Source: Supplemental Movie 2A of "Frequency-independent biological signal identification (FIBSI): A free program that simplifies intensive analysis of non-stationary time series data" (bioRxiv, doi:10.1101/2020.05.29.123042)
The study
The authors present a program that detects events in raw time series and test it on recordings from rodent sensory neurons and on fluorescence movies of the gut in living zebrafish larvae.

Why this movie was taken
It is an example from an unfed larva (7-8 days post-fertilization; probably wild-type AB, though some unfed larvae in the study were transgenic). The larva was bathed in Nile Red for 2-4 h, anaesthetised with tricaine, embedded in agarose and imaged at 22 °C on a confocal microscope with a 10X objective. It is a single view: grey is bright field; red is Nile Red, a contrast dye outlining the space inside the intestine (the lumen), so its shape and brightness can change if the gut moves. One frame is 0.653 s; playback was set to 30 frames/s, but about half the frames in this file seem to be repeats. No clock, scale bar or labels are visible in the two frames seen.

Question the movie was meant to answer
Can dye in the gut make gut movements visible in an unfed larva, and if so where, in which direction and how often do they occur?

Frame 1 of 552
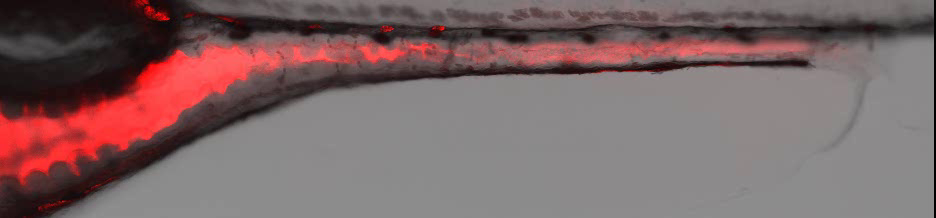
The unfed larva's gut is a muscular tube with dye filling its lumen from the wide anterior intestine, below the dark swim bladder, through the narrowing mid-intestine and almost to the vent at the ventral fin fold. A folded epithelium lines the tube, and its folds scallop the edge of the Nile Red column. Around it, circular smooth muscle narrows the lumen and longitudinal muscle shortens it. In other zebrafish larvae of 4-7 days, contractions spread both ways from the mid-intestine, toward the vent behind it and toward the mouth in the anterior bulb, and separate rectal contractions also occur [PMC7859111]. Enteric neurons probably coordinate them, and pacemaker-like interstitial cells may set the rhythm.

With no meal to stretch the wall, the experiment asks whether spontaneous contractions displace the swallowed dye. Tricaine, which blocks sodium channels, and the cool 22 °C bath may dampen them, although unfed larvae imaged under tricaine elsewhere still made regular tailward waves, about 1-2 per minute [PMC8821699].

At this moment the anterior lumen is open and full, while just behind it the dye column becomes thin and jagged, nearly interrupted where opposing walls lie close together. That could be an active constriction, a nearly empty resting segment, or folds crossing the focal plane; one frame cannot separate these. Farther back, a thin, fainter column suggests a narrow lumen holding less dye.

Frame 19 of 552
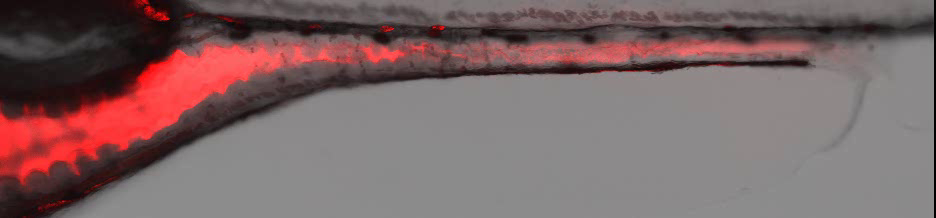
The gut is nearly quiet for most of these 12 seconds, then begins a weak squeeze in the mid-intestine. The anterior lumen stays full, and the column toward the vent keeps its width. The jagged segment behind the bulb keeps its dye pockets and the gaps between them almost unchanged until the end, so between contractions it is probably a nearly empty lumen packed with epithelial folds, although some muscle tone remains possible.

Late in the interval, the main dye pocket there shortens slightly, the strip just behind it thins, and the folds around the pocket start to slide toward the vent while the pigment cell above stays in place. This fits circular muscle starting to push dye tailward, although the shift is still only one or two pixels and longitudinal pulling could contribute.

Above the gut, the row of small dark bodies, probably blood cells in a trunk vessel, changes arrangement, suggesting that circulation continues under tricaine.

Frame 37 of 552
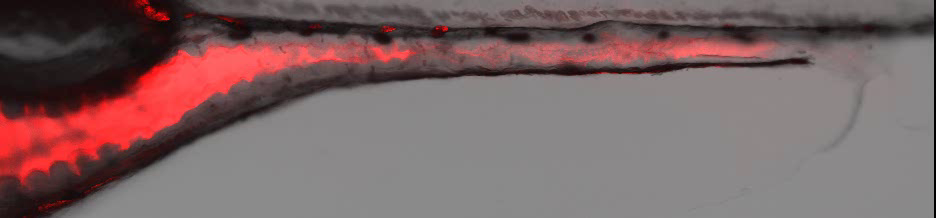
The squeeze has now entered the hindgut: a zone of narrowing moves toward the vent. Just behind the jagged mid-intestine, the Nile Red column thins first; its dim trailing edge then advances tailward, while the remaining dye brightens and fills out slightly ahead of it. The wall itself shifts tailward in the same order, first at the front of the hindgut and about 13 frames (8 s) later well behind it. That fits circular smooth muscle squeezing the lumen from front to back and pushing dye into a still-relaxed segment; it is too slow for a skeletal twitch.

The dye's vent end also draws back, re-extends and draws back again within these 12 seconds. Closure of the last stretch near the outlet or longitudinal muscle shortening could explain this; the quick reopening makes repeated squeezing of the terminal gut plausible. A very faint haze begins to appear beyond the fin fold at the end, perhaps a trace of leaked dye.

The anterior bulb keeps its overall shape, with only a slight dip of its upper wall near the taper. Enteric neurons or interstitial cells probably coordinate the wave, but Nile Red cannot show which.

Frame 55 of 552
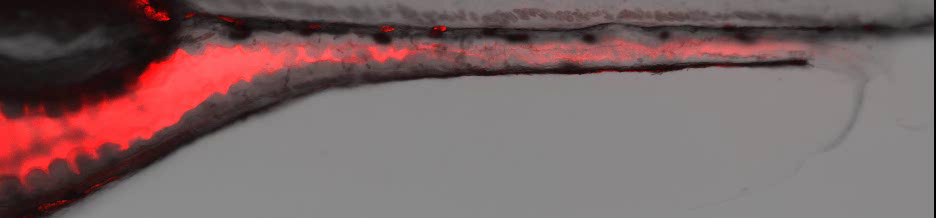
The squeeze reaches the end of the hindgut and then lets go. The wall just before the vent makes its fastest tailward shift in the first half of this interval, then slides back, and the concentrated Nile Red near the vent fades into a longer, streaky column. The hindgut's lower edge, which had stood apart from the body wall just before the vent, settles back against it. The vent end of the dye first reaches out, pulls back sharply once more, and extends again, so the terminal gut closes and reopens about every 10 frames (6-7 s), much faster than the wave that fed it. Rectal contractions separate from the tailward waves are known in zebrafish larvae [PMC7859111]; shortening by longitudinal muscle is the main alternative.

The dimming probably reflects the same dye spread along a longer lumen. A weak haze beyond the fin fold suggests that a little also leaks out, but no plug leaves and the hindgut stays filled.

In the bulb, the upper wall above the taper dips briefly and recovers, while the jagged mid-intestinal segment hardly changes. Activity is therefore strongest in the hindgut but not confined to it.

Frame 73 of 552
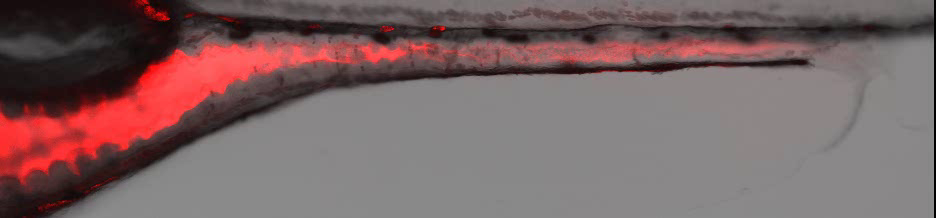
The gut is recovering between squeezes rather than lying still. In the mid-intestine and front hindgut, the folds that had been carried tailward drift slowly back toward the mouth, and the jagged segment and the thin strip behind it regain a little Nile Red. Elastic recoil and relaxation of the wall would do this, letting dye seep back in from the bulb or the hindgut. The folds where the bulb tapers also shift and sharpen their notches, but the lumen never closes there.

Late in the interval a shallow dip appears in the bulb's upper wall near the taper and then somewhat nearer the mouth. It is too faint to be sure of, but it would fit a weak mouthward wave.

Near the vent, the dye's end draws back once more midway through, about as far as in the earlier withdrawals, then extends again. The terminal gut is thus still closing and reopening after the hindgut squeeze has passed; there is no new wave or clear expulsion, and the haze outside fades. The trunk vessel's dark bodies keep rearranging, consistent with continuing circulation.

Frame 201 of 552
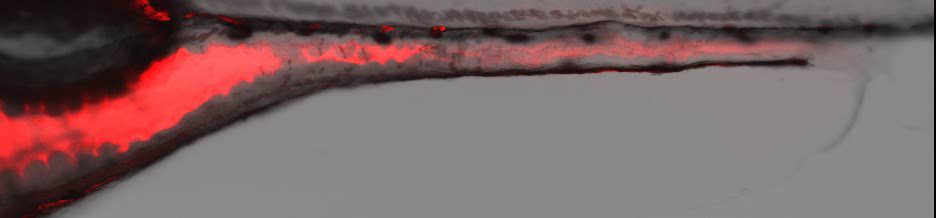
The gut makes two strong squeezes at the junction between the anterior bulb and the mid-intestine, about 45 seconds apart, each hard enough to break the Nile Red column. In the second, the bulb's upper wall presses inward, then the taper loses nearly all its dye while the pocket behind it stays bright. Within seconds dye re-enters the taper as the gap shifts tailward and the pocket thins. That order fits a ring of circular muscle contraction moving toward the vent, followed by relaxation and refilling. After each squeeze the hindgut wall also shifts tailward in sequence, nearly to the vent, so the wave continues there although it moves little dye and nothing is clearly expelled.

The bulb has a second, opposite pattern. Between the two squeezes an indentation of its upper wall starts near the taper and travels toward the mouth within a few seconds, and a fainter one follows later. These shallow waves do not close the lumen and probably stir its contents.

The pocket later regains dye, but a gap reappears at the junction and the bulb ends bluntly where it used to taper. Renewed contraction or sustained tone probably separates the two compartments; folds and focal shifts alone poorly explain this ordered emptying and refilling.

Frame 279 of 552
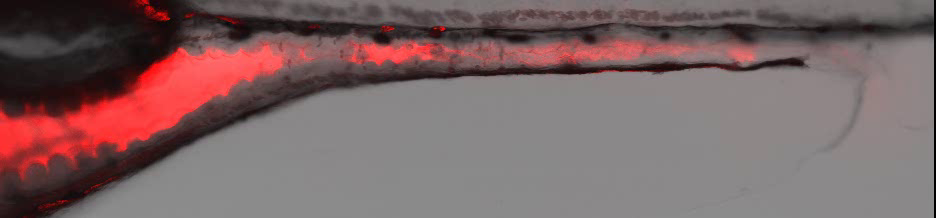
The gut carries one squeeze from the bulb junction to the vent and expels dye. The bulb's tapered end loses its Nile Red first, while the pocket behind it becomes compact and bright. That pocket is displaced tailward and crosses into the hindgut, whose dye content rises by roughly a quarter, as dye re-enters the bulb end. The load and the wall's tailward shift then run on without a break to the hindgut's end, about 20 seconds from its entrance, so a single propagating wave, or tightly coupled contractions, links both regions. Circular muscle contracting progressively and relaxing behind explains the order. Some dye later reappears farther forward in the pocket, so transport is partly reversible.

At the end of the hindgut a rounded bolus distends the lumen and bows its lower wall outward, as expected when muscle pushes dye against a closed outlet. The outlet then gives way: within two or three seconds the bolus collapses and a plume of dye spreads into the bath beyond the fin fold. A smaller bolus gathers again behind the outlet. Unfed activity can therefore empty the gut as well as mix it.

In the bulb, two shallow indentations of the upper wall run toward the mouth, one before the squeeze and one after it.

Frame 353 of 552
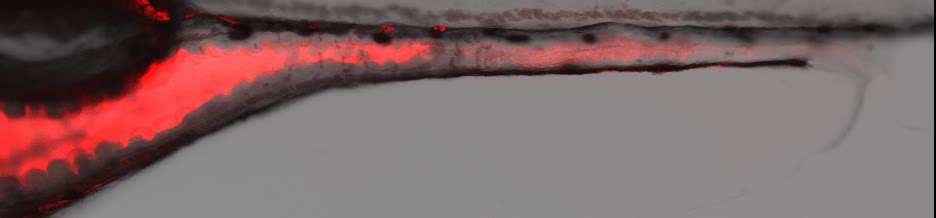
The junction between bulb and mid-intestine cycles between closed and open, and ends this interval open. Its Nile Red gap partly refills, empties again about 46 seconds after the previous closure, then refills while a new gap appears farther tailward and the pocket shrinks to a fragment. Dye then returns, leaving bulb and pocket joined by one column notched by epithelial folds. This again fits circular muscle squeezing toward the vent and relaxing behind, with the refill probably fed from the bulb. Such reopening argues against sustained tone as the barrier: the closure is phasic, and its regular return hints at a pacemaker.

The squeeze continues into the hindgut, where a small load of dye crosses the boundary and the wall shifts tailward in sequence almost to the vent. The boundary then empties, and the pocket's rear end stops abruptly again. The small bolus left near the vent disappears and the bowed lower wall straightens. No fresh plume accompanies this, so the dye probably slips back forward along the hindgut, which becomes faint and streaky. The haze beyond the fin fold fades as released dye disperses.

The bulb's upper wall dips inward three times in this interval. The front of the bulb is reached last where the order can be told, which fits mouthward waves.

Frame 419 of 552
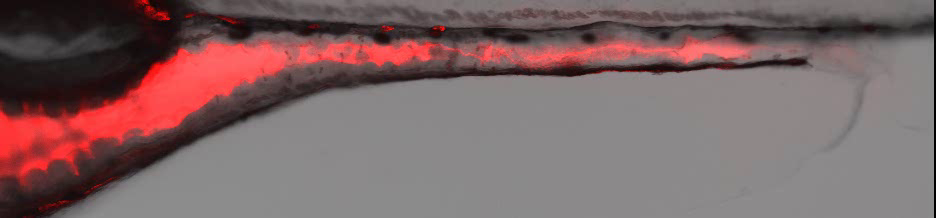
The mid-intestine passes its largest load of Nile Red so far into the hindgut, whose dye content rises by roughly 40%. A gap opens behind the bulb while the dye ahead is pushed across the folded boundary. The pocket then shrinks to a fragment as the anterior hindgut fills brightly. This order fits circular muscle contracting progressively toward the vent, with the wall ahead relaxed enough to receive dye.

The boundary then narrows to a thin, folded thread of dye, which probably limits backflow, while the pocket refills, most likely from the bulb. The mid-intestine had held more dye than before earlier squeezes, so the bigger load may simply reflect a fuller lumen.

Within the hindgut, the load spreads tailward and finally gathers near the vent, roughly 30 seconds after the squeeze left the bulb's taper. This supports one wave, or closely coupled contractions, spanning both regions, though enteric neurons and pacemaker cells cannot be distinguished here. Much dye remains inside. In the last few frames dye reaches the canal beyond the dark lower wall and a faint haze appears outside, so a release is probably starting. At the same time the bulb's walls indent and the indentation begins to move toward the mouth.

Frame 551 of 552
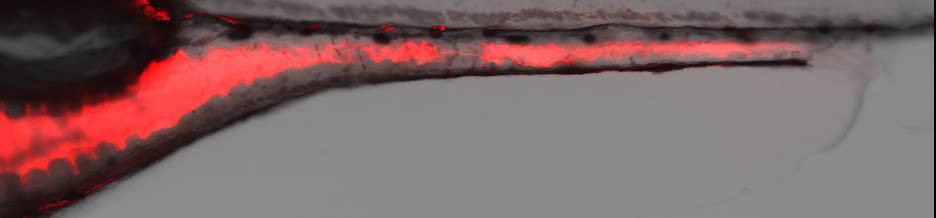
The gut first completes a second expulsion, then sends two more squeezes toward the vent. The dye gathered at the hindgut's end moves through the outlet canal, and a plume spreads beyond the fin fold, slower and more drawn out than the first. The hindgut tip then lies empty and the haze disperses.

In both later squeezes the bulb's walls press inward near the taper, a gap opens at the junction and shifts into the mid-intestine, and the pocket shrinks as dye crosses into the hindgut, adding roughly a fifth to its content each time. Dye then refills the taper, and the boundary becomes a folded, nearly empty stretch again. This fits circular muscle contracting progressively and relaxing behind. The first of these loads reaches the vent and briefly enters the outlet canal, but withdraws with no new plume, so the outlet does not open fully for every wave.

The bulb's mouthward waves are now at their strongest: dips of the upper wall start near the taper and reach the front of the bulb some 8-10 seconds later, recurring irregularly every 12-30 seconds. Such waves are known from other zebrafish larvae [PMC7859111] and probably mix the bulb. Unfed motility thus combines mouthward stirring in the bulb with tailward propulsion about every 45-50 seconds behind it.

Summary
The gut runs two motor patterns at once. Behind the bulb, circular muscle closes the lumen at the bulb-mid-intestine junction, pushes Nile Red tailward, then relaxes so that dye refills from the bulb. The mid-intestine loses dye near frames 20, 90, 163, 233, 306, 376, 453 and 525, and the hindgut wall shifts tailward after each loss. The first squeeze was weak; from frame 233 on, each one carried a load into the hindgut, the largest near frame 380. Two loads were expelled: a bolus burst through the outlet at frames 268-272, and a slower release ran from about 416 to 441. A faint haze around frames 36-60 suggests a small early leak, and near frame 490 dye entered the outlet but withdrew. In the bulb, shallow wall indentations travel toward the mouth and strengthen with time. The frames in this file are all different, so at 0.653 s each the movie covers about 6 minutes.

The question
The movie answers it for this larva. Dye reveals movements in the bulb, mid-intestine, hindgut and outlet. Direction is mouthward in the bulb and tailward from the junction to the vent, with some backflow between squeezes. Tailward squeezes recur every 70-77 frames, about 47 s or 1.3 per minute, and the hindgut follows one for one. A wave takes roughly 30 s from the bulb's taper to the vent. Late in the movie, mouthward bulb waves come about every 20 s (3 per minute), irregularly. Unfed larvae elsewhere showed tailward waves at 1.1-1.7 per minute at 7-8 days [PMC8821699] and bulb contractions at about 2 per minute at 5 days [PMC11602112]. Speed in micrometres needs a scale, and this is one anaesthetised larva.

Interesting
1. The mid-intestine fills more before later squeezes: its peak dye signal rises from about 1.1 times the starting value near frame 150 to 1.3, 1.6 and 1.7 times near frames 365, 440 and 510, while the interval barely changes. Filling or contraction strength may therefore vary separately from the pacemaker, perhaps through stretch, stronger bulb waves or changing anaesthesia. The pattern is fairly certain, its cause is not. Test: vary tricaine and luminal volume, and image smooth-muscle calcium.

2. The mid-intestine-hindgut boundary behaves like a gate, opening for a load at each squeeze from frame 233 and then narrowing to folds. It might limit backflow. Moderately sure; folds leaving focus could exaggerate closure. Test: volumetric imaging with labelled muscle, plus tracer placed in the hindgut.

3. The outlet has its own behaviour. The dye's vent end withdrew about four times between frames 27 and 64, roughly every 6-11 s, and only some later waves were let through. Rectal contractions or a sphincter are likely; longitudinal shortening could look similar. Test: track labelled wall cells at the outlet, comparing normal larvae with those lacking enteric neurons or with pacemaker-cell function blocked.

